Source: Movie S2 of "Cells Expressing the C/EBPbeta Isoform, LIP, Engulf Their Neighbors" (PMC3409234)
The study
The authors force human breast cancer cells (MDA-MB-468) to make LIP, a short isoform of the transcription factor C/EBPbeta, using an adenovirus, and study how these cells behave and what happens to them and to the cells around them.

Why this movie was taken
To watch a mixed, matrix-attached culture live. LIP-expressing cells, which are GFP positive (green), were mixed 1:3 with uninfected MDA-MB-468 cells loaded with CellTracker orange dye (shown red). Pixels with both signals look yellow. Single panel, fluorescence only, Zeiss LSM 510 inverted confocal microscope with a 20× objective, 37°C and 5% CO2. Filming began about 36 h after mixing, one image every 4 min, stated as 12 h; the file has 160 frames, which at that interval is nearer 10.6 h. No clock or scale bar is visible in the frames supplied.

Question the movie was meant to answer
How do the green LIP-expressing cells behave over several hours, how do they and the dye-labelled cells interact, if at all, and what becomes of each?

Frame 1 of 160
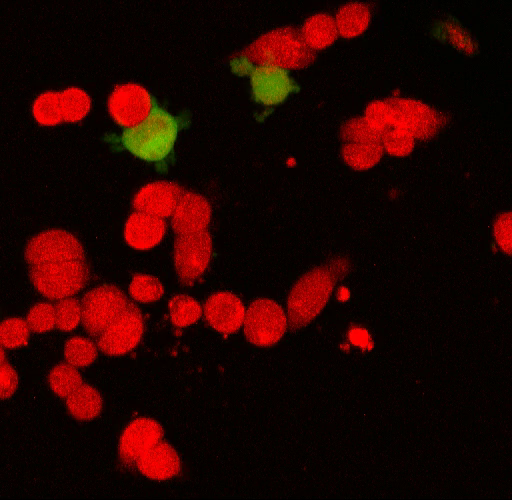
MDA-MB-468 cells are EGFR-rich, triple-negative breast cancer cells that normally adhere to the matrix and to one another. LIP lacks the N-terminal transactivation domains of C/EBPbeta but still competes for the same DNA sites, so it is considered an inhibitor of the longer isoforms (PMC8766495) and could reprogramme transcription. The mixed culture asks whether this changes how a cell moves, treats its neighbours and survives: GFP marks LIP-expressing cells, and CellTracker fills the cytoplasm of uninfected ones.

About 36 h after mixing, most CellTracker cells are smooth and rounded, held in pairs, chains and clusters, while a few are elongated with tapered ends. The two clear GFP cells instead extend irregular, lobed protrusions around their bodies, suggesting active cortical actin, and each touches a CellTracker cell. Both also carry weaker dye signal spread through the cell body, more than GFP spill-over would probably give. In the brighter one a zone looks dye-rich mainly because GFP is scarcer there. Even dye suggests transferred dye, or a dyed cell that became infected, more than one discrete swallowed cell. A dim GFP signal lies beside a granular, dye-labelled body in a third place.

Some death has probably already occurred: a shrunken, intensely labelled cell is surrounded by small fragments, and other dye-filled particles are scattered nearby, none of them clearly tied to a GFP cell.

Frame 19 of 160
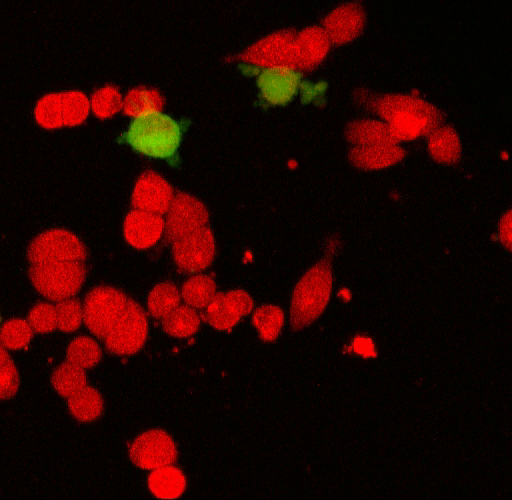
The uninfected cells are proliferating: three CellTracker cells divide within about 70 minutes. One in the central chain pinches in two early on, and its round neighbour splits near the end. The third is the round cell touching the brighter GFP cell. It shows a dye-poor central zone midway, probably condensed chromosomes, then becomes two smaller cells by this frame, one still overlapping the GFP cell. Contact with a LIP-expressing cell therefore did not stop mitosis, and some of the rounding I noted earlier was mitotic rather than the resting shape.

Both GFP cells keep remodelling their surface without travelling far. The dimmer one loses its lower lobes and pushes out a cluster on another side, which suggests repeated blebbing or ruffling driven by actomyosin. The dye signal inside the brighter cell persists, but no uptake has been seen. The dim GFP and dye body left view early, so it was probably loosely attached.

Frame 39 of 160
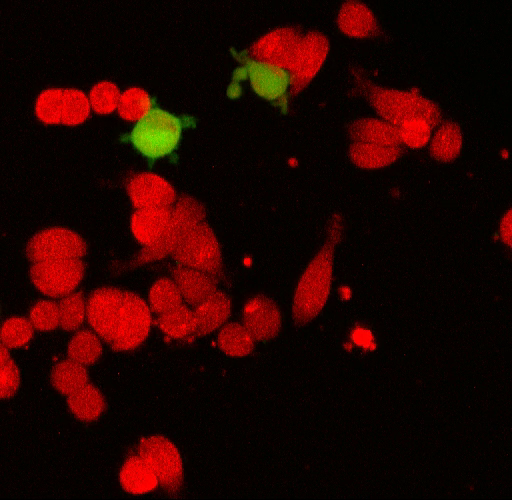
The uninfected cells are respreading and reorganising, while the LIP-expressing cells stay in contact with them and keep blebbing. In the central chain the newly divided daughters separate within minutes, then broaden and dim as they and their neighbours flatten and pack together, probably rebuilding adhesions after mitosis. The cells above extend a thin, faint sheet onto the matrix, and the pair at the bottom rotates about its contact.

The dimmer GFP cell has shifted along its two CellTracker partners. Its lobes regrow mainly on the opposite side, some as beads on narrow stalks. Those partners meanwhile pull in a tapered tail and become compact, and a third cell detaches from them; whether the GFP cell drives this is unclear.

The brighter GFP cell keeps its dye signal although the adjacent daughter has moved partly out from over it, so overlap with this daughter cannot be its main source. The dye is nearly uniform across the cell body, while GFP is about a third weaker in the zone that looks dye-rich. That favours dye spread through the cytoplasm over one compact engulfed cell, though dispersed remains of earlier uptake are possible. No CellTracker cell is engulfed here, and no GFP cell dies.

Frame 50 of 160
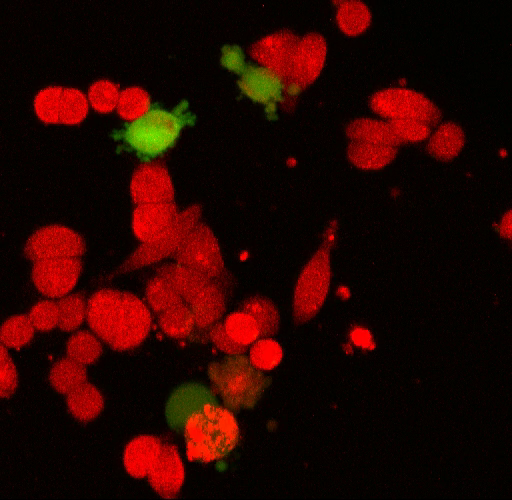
A loosely attached mixed cluster sweeps in from outside the field and reaches the lower edge of the central chain within about 16 minutes. It turns and is still moving, so it is probably carried passively rather than crawling. It contains a smooth, dim GFP sphere, a lobed cell with both signals, two bright round CellTracker cells and a body packed with coarse dye clumps. GFP fills that body between the clumps, where dye is more than four times stronger than in its most GFP-rich part. It could be a LIP-expressing cell loaded with internalised dye-labelled material, or a dying cell; no uptake was filmed.

The brighter GFP cell extends a process that meets the top chain cell, then draws it back as its body elongates and sprouts many small lobes. It shows no such clumping: its dye stays even through the body, so it gives weaker evidence of swallowed material. The dimmer cell gathers blebs into a larger terminal lobe, and a small bead with both signals separates at its opposite end, probably a shed bleb. At upper right, an elongated CellTracker cell retracts its tail and compacts against its neighbours.

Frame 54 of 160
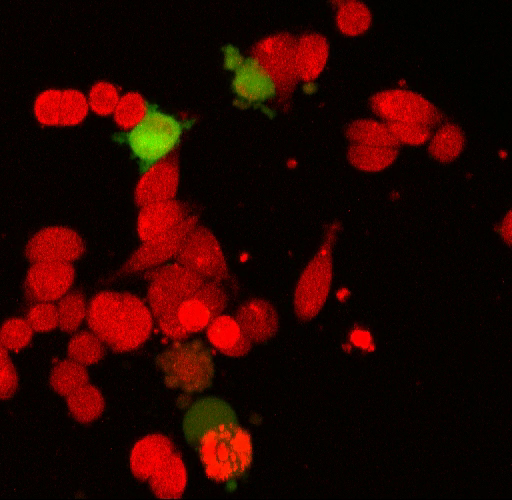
The mixed cluster docks: it makes one more jump within about 4 minutes, then nearly stops. Its two bright round CellTracker cells now lie over the flattened chain cells, still unspread, so firm attachment is not shown. The neighbouring cell carrying both signals keeps reshaping its lobes, so its cortex is probably still contractile.

The smooth GFP sphere and the clumped, dye-loaded body stay paired, and the clumps now look more like separate rounded compartments, one ring-shaped. This fits dye-filled vacuoles in a LIP-expressing cell, with the sphere perhaps a large bleb of it, but a dying, fragmenting cell would look similar.

The uninfected neighbours respond with protrusions of their own. The top chain cell tapers toward the brighter GFP cell as that cell extends a pointed process, and a faint dye-labelled extension runs up alongside the GFP cell. Contact is therefore active on both sides, and either cell could be pulling. A partner of the dimmer GFP cell likewise spreads a thin fan beside it. The dimmer GFP cell partly draws its terminal lobe back, then re-forms lobes, while the bead it probably shed drifts farther off. No engulfment is seen.

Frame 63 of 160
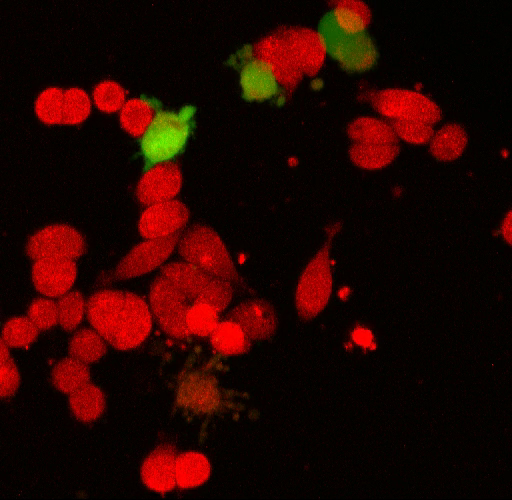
One cell carrying both signals now changes shape in a way that may mark cell breakdown. The lobed cell below the central chain moves from rounded blebs to thin, beaded arms radiating from a smaller core within about 16 minutes. Similar beaded protrusions form when apoptotic monocytes disassemble, but were not found in two epithelial lines (PMC4490561). Death is therefore possible but not shown here; extreme, reversible blebbing or retraction fibres would look alike.

The mixed cluster comes apart. The clumped, dye-loaded body and its smooth GFP sphere tumble together, then leave the field, while the two bright CellTracker cells stay. Remaining paired through the tumbling suggests the sphere is joined to the body, perhaps as a large bleb. Another loose pair drifts in: a smooth GFP sphere, nearly dye-free, joined to a smaller body with both signals. It turns beside the uppermost CellTracker cell for about 20 minutes and is still moving as it crosses that cell, so their shared signal there is probably overlap rather than uptake.

The dimmer GFP cell sends out and withdraws a beaded process within minutes, then rounds up; the brighter one keeps blebbing. No engulfment is seen.

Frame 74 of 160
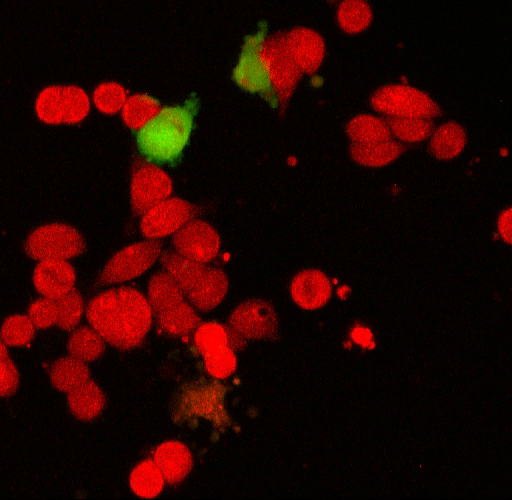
The uninfected cells keep entering mitosis. The lone elongated CellTracker cell withdraws its tail and rounds up within about 8 minutes, then develops a dye-poor centre, probably where condensed chromosomes exclude the dye; a cell in the left-hand column begins to look similar. Neither has divided yet. A chain cell enlarges a round, dye-free vacuole.

The two-signal cell draws in most of its beaded arms, and its core broadens into a ragged, grainy body, leaving a few separate beads. It has not fragmented further, so blebbing from which it partly recovers fits, though a damaged or dying cell remains possible.

The drifting GFP pair passes the dimmer GFP cell and leaves. The uppermost CellTracker cell then shows no GFP, supporting overlap.

The dimmer GFP cell spreads from a sphere into a crescent against its partner, with dye specks along the contact. The brighter one separates from the top chain cell and pushes a thin edge over the adjoining daughter. Both suggest strengthened contact, possibly early wrapping, but no engulfment is shown.

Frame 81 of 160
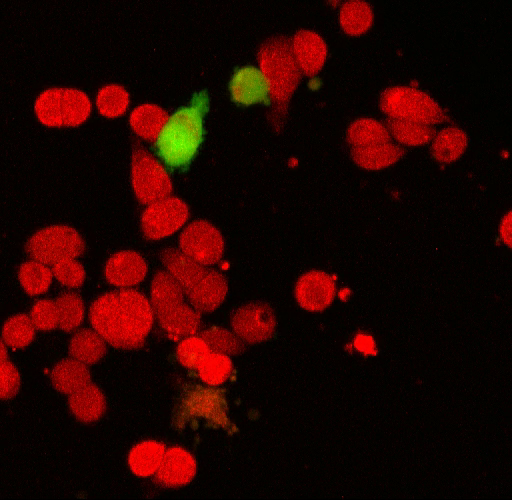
The uninfected population completes one of the mitoses I had suspected. The left-hand column cell with the dye-poor centre stays round for about 20 minutes, elongates, then becomes two daughters within about 8 minutes, consistent with anaphase and cytokinesis. The lone rounded cell has not divided, so it may still be held before anaphase. The spindle-shaped cell beside the large chain cell withdraws its tapered ends and rounds up, perhaps for mitosis, though simple detachment would look the same.

The possible wrapping I raised does not progress. The dimmer GFP cell throws out and retracts lobes along its partner, then contracts to a sphere with a small contact; a faint dye patch now lies on its far side, more consistent with internal material than with overlap by that partner. The brighter GFP cell slides off the adjoining daughter, leaving it intact, and its own even dye signal is unchanged, so nothing was taken up. Its GFP has risen by more than a third since filming began, so it is probably still accumulating the transgene product. The two-signal cell barely changes, so its fate remains open.

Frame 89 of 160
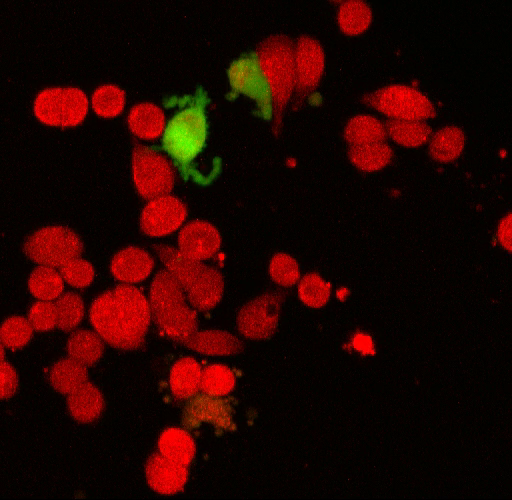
The lone rounded CellTracker cell completes its suspected mitosis: it elongates, then becomes two daughters within about 8 minutes. One daughter's outline becomes notched and uneven before rounding up again, probably transient cortical blebbing as cytokinesis ends. The vacuole-bearing chain cell, which lay against the other daughter as the pair separated, then draws out a thin taper toward it, suggesting a forming or stretched adhesion.

The LIP-expressing cells cycle protrusions within minutes. The brighter cell reaches almost to the dimmer one and withdraws, then within about 4 minutes sends out a long, curled, beaded process from its opposite end. The dimmer cell respreads along its partner with alternating lobes, and its dye patch stays on the side away from that partner. Both cells remain intact, so rapid reversible contractility fits better than terminal breakdown.

The two bright CellTracker cells slide from the chain onto the two-signal cell, whose visible core shrinks while GFP-tinged beads flank the pair. This could be overlap, fragmentation or early wrapping; no engulfment is shown.

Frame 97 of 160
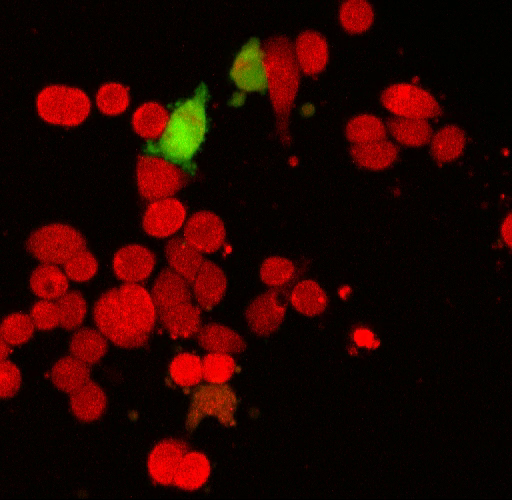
The two-signal cell looks more like an adherent cell under tension than one breaking apart. As the two bright CellTracker cells shift back toward the chain, its body is exposed again, becomes less ragged and forms a concave edge between two arms, one lengthening into a taper. This makes overlap the better explanation for the shrunken core I noted, and argues against wrapping. A few dim beads remain detached, so earlier damage is not excluded.

The brighter GFP cell retracts its curled process within about 4 minutes, then elongates and pushes lobes onto the top chain cell. The dimmer one extends a long process beside its partner and loses it just as quickly, with its dye patch still on the far side. No uptake occurs.

Among uninfected cells, the vacuole-bearing cell extends a process between the two new daughters, ending in a faint fan, probably adhesive spreading. One daughter briefly becomes angular, then rounds again. In the left-hand column, a daughter born about an hour ago shows a round dye-poor centre; another mitosis so soon is implausible, so this is more likely its nucleus or a vacuole coming into the optical section.

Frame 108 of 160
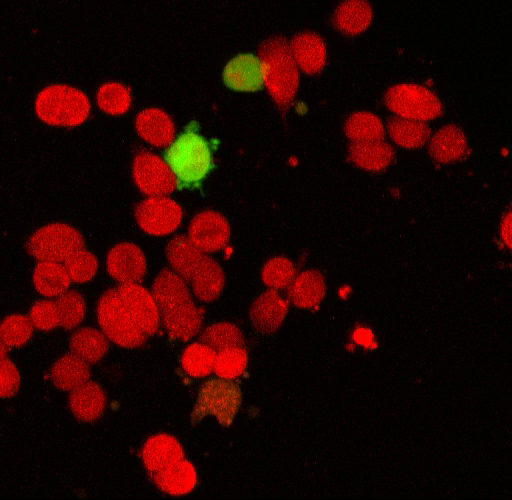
The brighter LIP-expressing cell releases one grip and contracts along another. It stays elongated between the daughter cell and the top chain cell for about 25 minutes, then within about 4 minutes loses its far lobes, rounds up and shifts against the chain cell's flank, before fine blebs sprout again around its free surface. The daughter elongates and follows, so the two are probably adhesive enough for the GFP cell to pull it. The dimmer GFP cell loses its lobes and becomes a smooth sphere, while its partner's tail shortens; both signals overlap at their contact. Neither neighbour is engulfed.

In the chain, a rounded CellTracker cell develops a dye-poor bar, probably a metaphase plate seen edge-on. The former spindle-shaped cell, still round, gains a dye-poor centre too, which supports mitosis over simple detachment. The young daughter in the left-hand column keeps its dye-poor zone without rounding further or dividing. The vacuole-bearing cell and two recent daughters draw together as its process shortens.

The two-signal cell shifts with the bright pair while keeping its notched edge, suggesting attachment to them and weakening my idea of an adherent cell under tension.

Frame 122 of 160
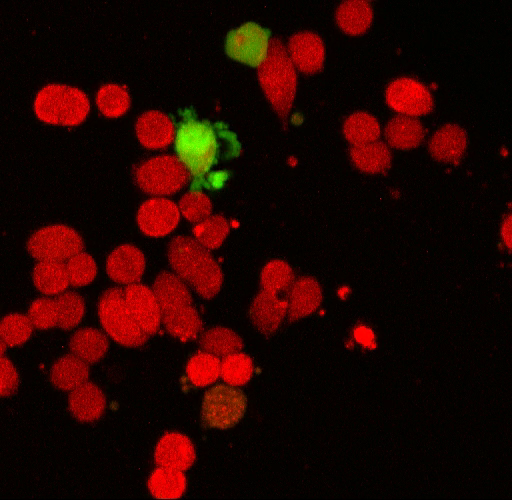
The brighter LIP-expressing cell tests the space between its neighbours without taking either in. It drives a process into the gap between the two CellTracker cells it touches, holds it there for about half an hour with the tip at times showing beyond them, then withdraws it. Over the same period long processes from its free side come and go within minutes. An anchored process beside short-lived ones suggests contractile, actin-rich protrusion with adhesion in the gap; the neighbours stay whole.

The dimmer GFP cell re-forms lobes and slides to its partner's upper end as the partner becomes spindle-shaped. Its dye patch, modestly richer in dye than the GFP-rich part, travels with it well away from the contact, again favouring internal material.

The chain cell with the dye-poor bar divides within about 8 minutes, confirming metaphase; its daughters look uneven, then round up beside the brighter GFP cell's lobes.

The two-signal cell loses its notch and compacts into a granular sphere. It could be dying or simply contracted, but it shows no new fragmentation.

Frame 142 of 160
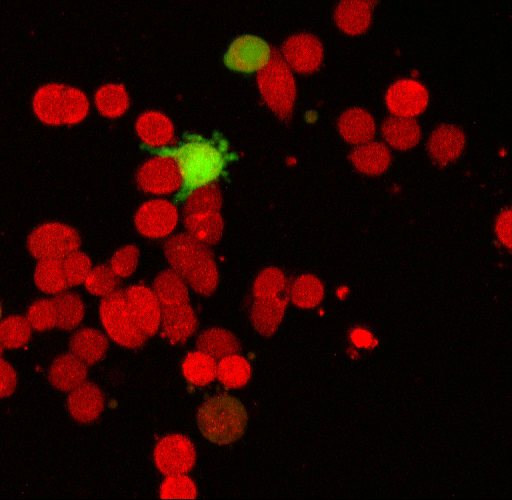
The brighter LIP-expressing cell shifts its hold from one neighbour to another and ends in its most cup-like contact yet. Within about 16 minutes it moves along the chain and partly covers one recent daughter, while the adjoining chain cell stretches with it, probably through adhesion. It later slides back, uncovering that daughter intact, then pushes one arm between the top two CellTracker cells and another around the opposite side of the chain cell. This could be early wrapping, but the cell is still largely exposed and such arms have repeatedly retracted.

The dimmer GFP cell becomes smoother, and dye now borders a GFP-rich centre, suggesting dye-containing cytoplasm around the nucleus or a vacuole.

The two-signal cell smooths and enlarges, its area growing by roughly 40%. Both signals become paler, but their totals across the cell do not fall, so this is dilution by swelling or flattening rather than leakage; its membrane is probably still intact.

The former spindle-shaped cell beside the chain finally divides, a little over three hours after it rounded up and after about 1.7 h with a dye-poor centre, an unusually slow mitosis if it was in mitosis throughout. Its daughters bleb violently for about half an hour, then become compact.

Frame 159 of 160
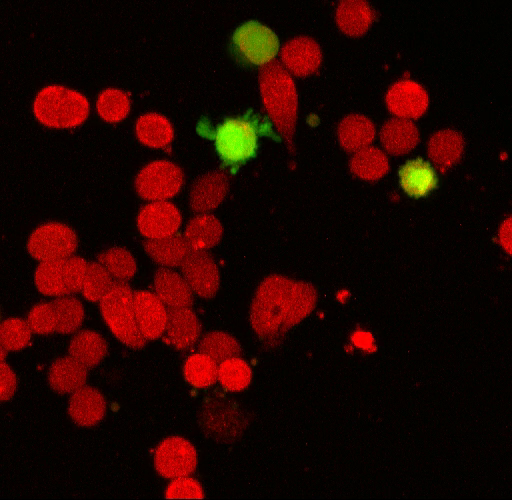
One cell carrying both signals now almost certainly dies by lysis. The swollen, smooth cell below the chain loses over 90% of its GFP and about half its dye between two successive images, within 4 minutes, leaving a dim, speckled dye remnant in place. Soluble GFP probably escaped through a ruptured membrane, while dye bound to cell proteins partly stayed behind, so the earlier swelling now reads as preceding rupture. Small beads beside it keep both signals, so they had probably sealed off as separate vesicles.

The brighter LIP-expressing cell does not complete the wrapping I considered. It stretches the chain cell, releases it, and that cell rounds back up; it then stays against the recent daughter, which tapers toward it as it moves off. Its processes now reach the tail of the dimmer cell's partner. Both neighbours survive.

Another blebbed GFP cell enters and reaches the right-hand CellTracker group within about 12 minutes, probably carried by flow. It carries strong dye throughout its body, acquired off-camera. The vacuole-bearing cell and two daughters close into one smooth outline in about 12 minutes, with total area unchanged, suggesting strengthened cell–cell adhesion; their borders are no longer resolved, so fusion is not excluded.

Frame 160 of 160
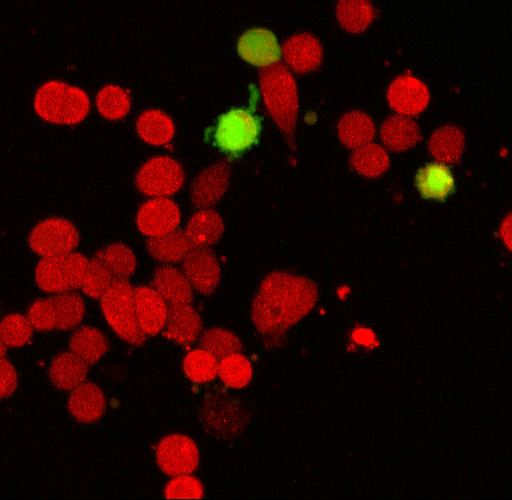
The LIP-expressing cells end the movie still probing and gripping their neighbours, with no completed engulfment. Within 4 minutes the brighter one withdraws its broad side lobes and extends a narrow process alongside the dimmer cell's partner, so its actin-driven protrusions are still being rebuilt rapidly. The recent daughter stretches up to its lower edge, so a thin adhesion probably still holds them.

The newly arrived GFP cell shifts beneath the rightmost CellTracker cell. Its dye moves with it and fills the whole body, rim and GFP-rich core alike, including the side away from that neighbour. Overlap therefore cannot explain it, but an even fill suits transferred dye, fusion or an infected dyed cell better than one compact swallowed cell. The dimmer cell draws in its GFP crescent and rounds up.

The lysed remnant does not regain GFP, consistent with irreversible rupture. Uninfected cells otherwise barely change. Overall, this movie shows repeated contact, pulling and one likely death of a cell with both signals, while the dye's origin remains unfilmed.

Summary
Uninfected MDA-MB-468 cells adhere, divide and compact, while LIP-expressing cells continually remodel their surfaces and grip their neighbours. At least seven CellTracker cells divide, three by about 70 min, including one touching the brighter GFP cell, and the last at about 8.5 h. Daughters respread and pack together.

The two resident GFP cells extend and retract lobes and beaded processes, most within 4–12 min, probably through actomyosin contraction; one process stays between two neighbours for about half an hour. They shift along and sometimes pull neighbours; the brighter one's most cup-like contact, at about 9.4 h, does not close. Its GFP rises by half or more. Both carry weak dye throughout, as contacts change.

A drifting cluster arrives at about 3.2 h, bringing a granular cell with both signals and a clumped, dye-loaded body that later leaves. The granular cell beads, compacts by 8.1 h, swells, then loses nearly all GFP within 4 min at about 9.7 h, probably by lysis. Another GFP cell containing dye arrives near the end. No complete engulfment is visible.

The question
Partly. LIP-expressing cells bleb vigorously, make repeated reversible contacts and tug neighbours, probably through adhesion (frames 54, 81, 108, 122, 142). Touched CellTracker cells remain whole and can divide (frame 19), and also reach toward the GFP cells (54). Both resident GFP cells survive, but one cell with both signals probably lyses (146–147); its GFP was weak, so its LIP expression is uncertain.

Dye that travels with GFP cells does not by itself show engulfment. In the brighter cell and the late arrival it fills the body evenly, whereas a swallowed cell in another movie of this study (S3) is a dye-rich disc in a GFP-poor hollow. Only the drifting clumped body (50–60) has strong dye compartments inside GFP, and the dimmer cell has a faint patch (89–142). Dye transfer, fusion or residual virus infecting dyed cells could explain the even dye. This movie therefore does not show whether LIP-expressing cells consume neighbours, or what finally happens to the neighbours.

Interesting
1. GFP cells hold even dye, with local GFP-poor zones. The brighter cell's zone has about the same dye as the rest while GFP is about a third lower; the dimmer cell's patch is up to about 30% richer. I am fairly confident the dye is internal, but not of its origin. Dyes can pass between co-cultured cells without engulfment: MitoTracker moves from astrocytes to neurons even in conditioned medium (PMC13030966). Z-stacks with membrane, nuclear and LAMP1 markers, plus conditioned-medium transfer to test for loose dye or carry-over virus, would separate these.

2. The swollen cell keeps its total dye and GFP until rupture, then loses over 90% of GFP but only about half its dye in one interval (146–147). Membrane rupture is likely, since bound dye should leak less. Beading about six hours earlier would fit apoptosis ending in secondary necrosis, in which dying cells rupture if not cleared (PMC12401683), but beaded arms are not specific and the pathway is unknown. Propidium iodide and a caspase-3/7 reporter, with caspase or necroptosis inhibitors, would test it; a GFP-only virus would show whether LIP matters.

3. The vacuole-bearing cell and two new daughters become one smooth-edged mass, gathering slowly and closing at 156–159 without changing area. Adhesive compaction is likelier than fusion or invasion among uninfected cells, though I have low confidence. Membrane and nuclear labels with E-cadherin blocking or ROCK inhibition would distinguish them.

